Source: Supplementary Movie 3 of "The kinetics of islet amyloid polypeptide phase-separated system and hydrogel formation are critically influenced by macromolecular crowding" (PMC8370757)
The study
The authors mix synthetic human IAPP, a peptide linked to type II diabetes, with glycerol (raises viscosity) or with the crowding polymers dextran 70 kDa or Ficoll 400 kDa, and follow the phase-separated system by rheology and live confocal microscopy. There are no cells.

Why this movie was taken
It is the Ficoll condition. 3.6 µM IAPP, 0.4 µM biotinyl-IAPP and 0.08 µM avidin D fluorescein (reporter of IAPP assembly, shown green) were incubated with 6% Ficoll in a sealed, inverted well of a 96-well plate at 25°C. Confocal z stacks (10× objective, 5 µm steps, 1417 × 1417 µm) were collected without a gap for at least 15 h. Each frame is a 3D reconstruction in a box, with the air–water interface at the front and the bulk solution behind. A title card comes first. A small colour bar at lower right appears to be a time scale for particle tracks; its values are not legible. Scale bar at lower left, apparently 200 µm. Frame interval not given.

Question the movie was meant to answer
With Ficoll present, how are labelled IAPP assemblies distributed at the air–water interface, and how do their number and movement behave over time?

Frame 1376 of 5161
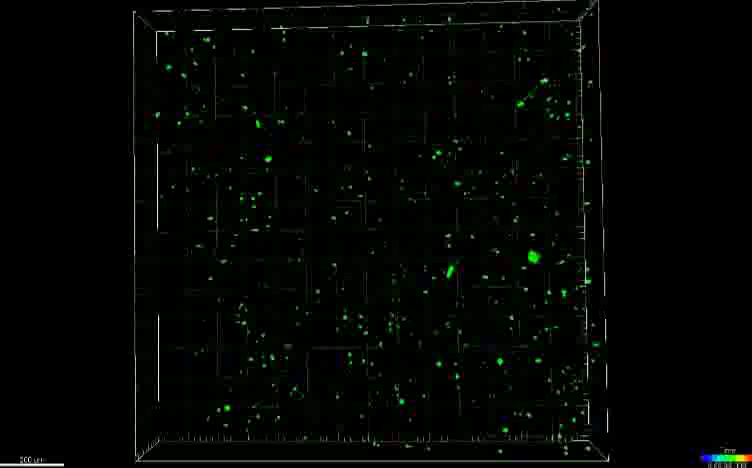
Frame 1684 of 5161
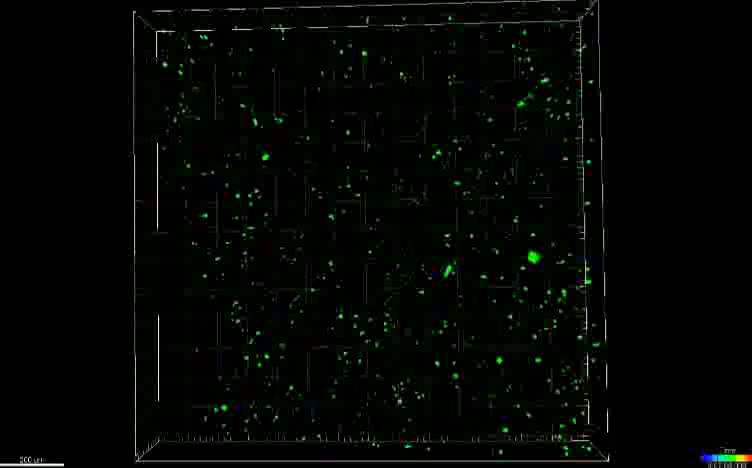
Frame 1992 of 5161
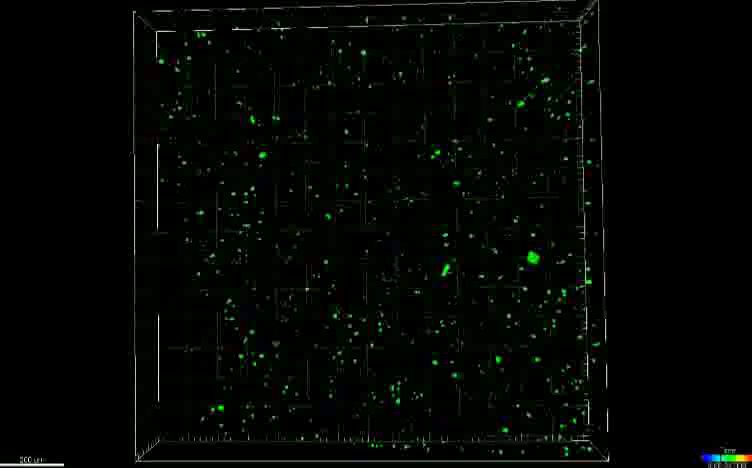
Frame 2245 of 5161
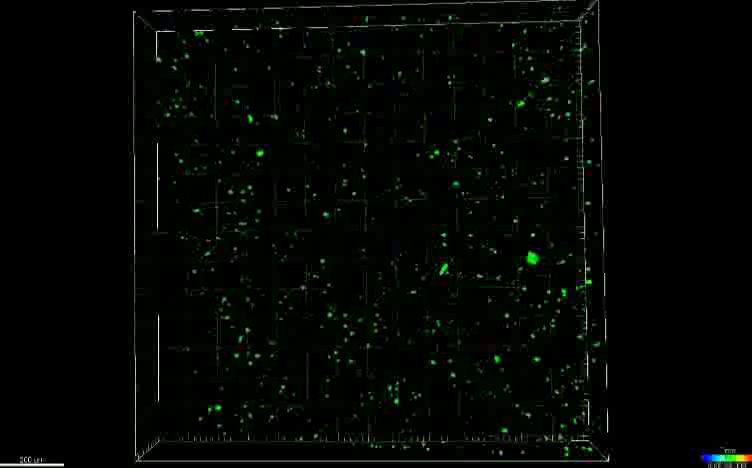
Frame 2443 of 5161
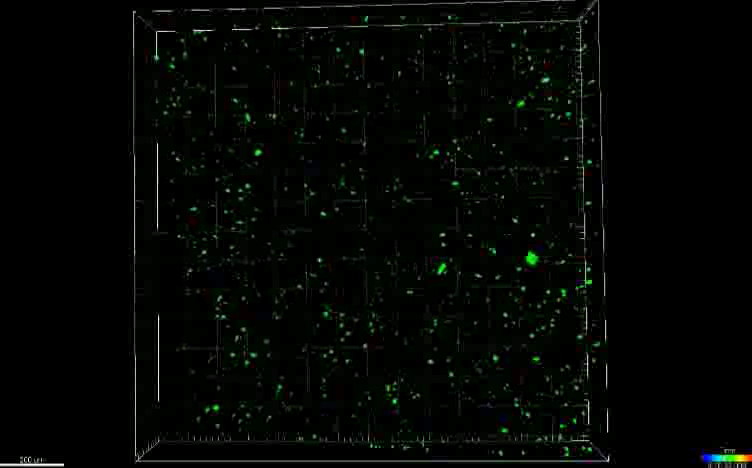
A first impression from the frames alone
Settled IAPP assemblies move as one stretching layer instead of diffusing, and the motion fades without changing its pattern. Seen: from 1376 to 4126 the largest assembly moves about 25 µm, the rod about 70 µm, and bodies low on the formerly sparse side about 90 µm, the fastest about 150 µm. All head for the same edge, with an upward component high on that side. Neighbours changed their spacing by a median of only about 3 µm. The pace falls gradually to less than half by 4984 with similar proportions. Known: IAPP adsorbs and can gel at air-water interfaces, and free micrometre particles in a moderately viscous liquid wander independently. Inference: the bodies are probably embedded in an unlabelled or dim peptide film that a bulk stream shears and stretches. The slowing could be stiffening of that film, so the assemblies would act as built-in strain gauges of interfacial gelation. Ficoll viscosity alone would slow the bodies but would not by itself keep neighbours together.

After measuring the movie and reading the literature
Settled IAPP aggregates drift together, stretching then slowing
In one movie, hours after aggregates of a diabetes-linked peptide have settled at the water surface, they still drift together as one slowly stretching sheet rather than wandering separately, a coordinated late movement that the authors had already reported and plotted.

What is untested comes first: no bead, Ficoll-only or bulk control exists, and there is one Ficoll movie. Cause and specificity cannot be settled here.

The first reader saw settled IAPP assemblies drift together with graded speed, keep their neighbours and slow down. Tracking supports most of this. From frame 1378 to 4126 the largest body moves 24 µm and the rod 76 µm, bodies in the lower band about 150 µm, and the upper right hardly moves. The box stays still, so the stage did not drift. A smooth cubic field predicts held-out bodies with R2 0.94, while perspective alone explains 27%. Bodies depart from their neighbours' motion by about 2 µm per 765 frames, against 9-17 µm when shuffled. The same measure detects growing independent motion at frame 500 and levels off from 1378. Neighbours are not rigid: relative motion reaches 6.6 µm over 1378-4123.

Two corrections. The motion slows (42 of 49 early bodies), speeds up (63 of 64, median 1.44-fold), then slows to about half (64 of 64). And the area grows by 16%, in 216 of 231 triangles, mostly along the drift. The pattern is nearly constant, cosine 0.98-0.99.

Free diffusion in a thin liquid is excluded, by inference from size and viscosity. Embedding in a soft connected layer is the best reading, since IAPP gels at this kind of interface, but a Ficoll surface film is not excluded. The speed-up counts against reading stiffness from pace, so the strain-gauge idea is not supported; a fading drive fits equally well. A bulk stream is not shown.

In the other movies, glycerol shows a decaying early drift, dextran 2 a late uniform shift, dextran 1 nothing resolvable: coherent motion in 2 of 3, lasting stretch in 0 of 3.

The paper reports the core: coordinated late movement of the whole system, attributed to gelation outside the field. Figure 4A replicate 1 is this movie turned by 180 degrees, a Figure 4B panel closely resembles my track map, and Figure 3C already plots a late rise and fall of speed in dextran. Figure S4 covers early fusion only. What I did not find there is the strain field, area growth and pace curve of this replicate. These are quantitative additions to a reported phenomenon, so novelty and interest are low.

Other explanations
1) Weakening drive (evaporation, temperature or surface-tension gradient, relaxing stress outside the field) on a film of constant properties: 50%, not separable from stiffening. For: one scale factor describes the slowing, cosine 0.98-0.99; 63 of 64 speed up first. Against: nothing in the data tests it.
2) Progressive stiffening under a constant drive: 30%. For: bulk modulus rises for hours by rheology (text). Against: the earlier speed-up.
3) Ficoll surface layer, Ficoll being surface active as the authors state, carrying the bodies with little IAPP network: 15-20%. For: the lasting stretch is seen only in the Ficoll movie. Against: coherent motion also in glycerol and dextran 2. No Ficoll-only control.
4) Independent bodies in simple viscous Ficoll: under 5%. Against: local residual 2 µm against 9-17 µm shuffled.
5) Perspective, interface tilt or stage drift as the main cause: under 5%. Static box and right side; perspective fits 27-36%. It may still add some px of fanning and area growth on the left.
6) Video compression: keyframe refresh about every 153 frames gives jitter, not smooth tracks of 20-50 px.

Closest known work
PMC8370757 (source, opened): same late coordinated movement in this experiment, trajectories plotted, cause given as gelation outside the field; a late rise and fall of speed plotted for dextran. Left as new: the strain field of the Ficoll replicate (growth of area, constant pattern) and its pace curve. The paper speaks of compression (of the dextran field, and of the IAPP network by Ficoll at the interface); the area between these bodies grows instead.
PMC4989184 (opened, passages): IAPP gels at the air-water interface by interfacial shear rheology; same peptide and interface, no drift tracking, no Ficoll.
The authors' earlier phase-separation paper (their reference 29, cited by the source for aggregates moving together) was not found in the open collection and not opened; it may hold more of this.
PMC10386461 and PMC10137346 (titles and openings only): mechanics of particle and protein layers at the air-water interface; no IAPP.

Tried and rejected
Following the 'largest' and 'rod' by nearest spot track picked neighbouring bodies (39 and 118 µm); replaced by segmentation. First tracking of the other movies returned nothing; repeated with a faster detector on every second kept frame. The main movie's colour-bar time stayed unreadable. A clock from the rod-to-largest distance in Figure 4A against a check gives only a loose 280-340 frames per hour (inference). Zoom, tilt and perspective failed to explain the field. My earlier wording that mean-flow subtraction hides the common motion is withdrawn: the dextran bump survives it in Figure 3C, so small size may be the reason in Ficoll. Bottom row strain not interpreted (few bodies, box lines). Static grid spots remain in the all-body medians and strain samples, so pace is quoted from the moving cohort and strain may be slightly underestimated.

